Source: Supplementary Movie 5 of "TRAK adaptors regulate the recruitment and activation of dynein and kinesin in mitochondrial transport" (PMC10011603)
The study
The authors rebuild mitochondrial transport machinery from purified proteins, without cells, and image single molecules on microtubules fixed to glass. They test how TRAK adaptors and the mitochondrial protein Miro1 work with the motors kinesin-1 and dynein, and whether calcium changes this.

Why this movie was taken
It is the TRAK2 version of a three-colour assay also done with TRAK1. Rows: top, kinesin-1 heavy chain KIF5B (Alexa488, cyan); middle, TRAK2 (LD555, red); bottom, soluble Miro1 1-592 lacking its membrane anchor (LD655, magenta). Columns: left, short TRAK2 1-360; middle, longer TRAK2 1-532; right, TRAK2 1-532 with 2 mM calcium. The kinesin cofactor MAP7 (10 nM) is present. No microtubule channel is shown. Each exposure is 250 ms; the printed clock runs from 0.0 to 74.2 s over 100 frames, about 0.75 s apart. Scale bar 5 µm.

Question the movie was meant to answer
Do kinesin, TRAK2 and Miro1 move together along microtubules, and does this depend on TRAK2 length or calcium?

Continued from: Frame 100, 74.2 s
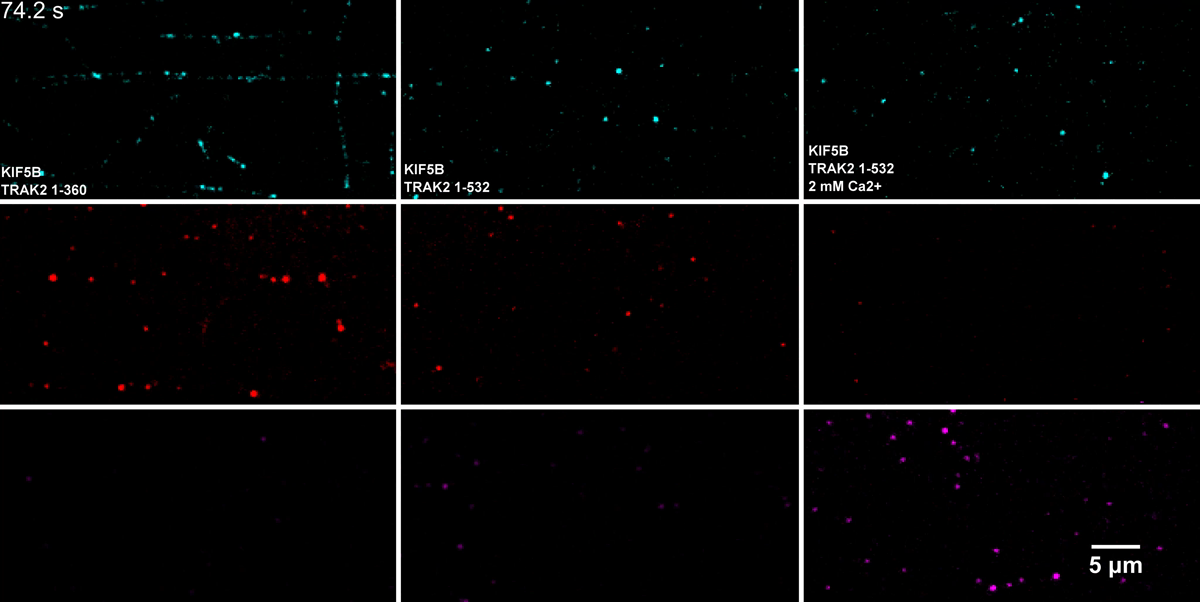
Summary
Kinesin-1 uses ATP to walk along microtubules, TRAK2 links it to cargo, and Miro1 normally anchors TRAK2 to mitochondria. MAP7 helps the motor bind the track. In this cell-free version, KIF5B walks in all three conditions, mostly at 0.2-1.1 µm/s and often without visible partners; with TRAK2 1-532 two lone motors cover about 18 and 14 µm and halt at the same place (42.8 and 71.2 s).

With TRAK2 1-360, KIF5B and the adaptor travel together for about 8 µm from about 4 to 14 s and probably again at 60-64 s. Other adaptor runs continue to 74.2 s, with opposite headings, pauses and restarts; one lasts from about 19 to 61.5 s, covers about 26 µm and changes microtubule. Miro1 is scarce, but one dim Miro1 crosses about 15 µm one way from 1.5 to 21 s without visible partners.

With TRAK2 1-532, a TRAK2 particle and Miro1 share one run (about 3-5 s), without a visible motor. Later adaptor runs, such as 20-24 s, lack Miro1. Most Miro1 is stationary or slides back and forth along straight lines. With calcium, KIF5B still walks (36.0 s) while Miro1 keeps landing and leaving, but none joins a clear run.

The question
Mostly no for TRAK2: I never saw all three proteins clearly travel as one. KIF5B moves with TRAK2 1-360 without detectable Miro1 (8.2, 10.5, 15.0 s). The motor-adaptor link itself looks weak with the longer TRAK2: about 11% of TRAK2 1-360 spots lie on KIF5B (1% expected by chance), but only 0.5% of TRAK2 1-532 and none with calcium. In the companion TRAK1 movie the same proteins overlap along tracks, with Miro1 on the longer adaptor even in calcium, so the assay can show the complex. Miro1 is far more abundant with TRAK2 1-532 at 0.0 s, yet hardly any sits on TRAK2, so abundance does not show length-dependent binding. Calcium does not stop KIF5B, but with TRAK2 scarce throughout and no three-protein run without calcium, its effect on the link cannot be judged. Dim or unlabelled partners could hide complexes.

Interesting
First, KIF5B decorates more microtubule with TRAK2 1-360 by 36.0 and 60.0 s, while its signal falls slightly with TRAK2 1-532. The short adaptor might activate motors better, or tracks and bleaching may differ. The change is clear, its cause uncertain; image microtubules and count landings per length, with and without each TRAK2 and MAP7.

Second, Miro1 slides along straight lines with TRAK2 1-532 (10.5, 51.8 s) and in calcium (26.2 s), reversing freely, with sideways scatter under 0.1 µm and a diffusion coefficient near 0.1-0.2 µm²/s. KIF5B signal lies on the same lines, so soluble Miro1 may diffuse along microtubules without TRAK2. The one-dimensional motion is clear, direct binding is a guess; test Miro1 alone on labelled microtubules, with and without calcium.

Third, one dim Miro1 travels one way in the TRAK2 1-360 field, though that fragment should lack the Miro1 site (394-431 in TRAK1, PMC10746525). Unlabelled partners, or direct Miro1-kinesin contact, could carry it. It is a single event; repeat it without TRAK2 and with brighter labelling.

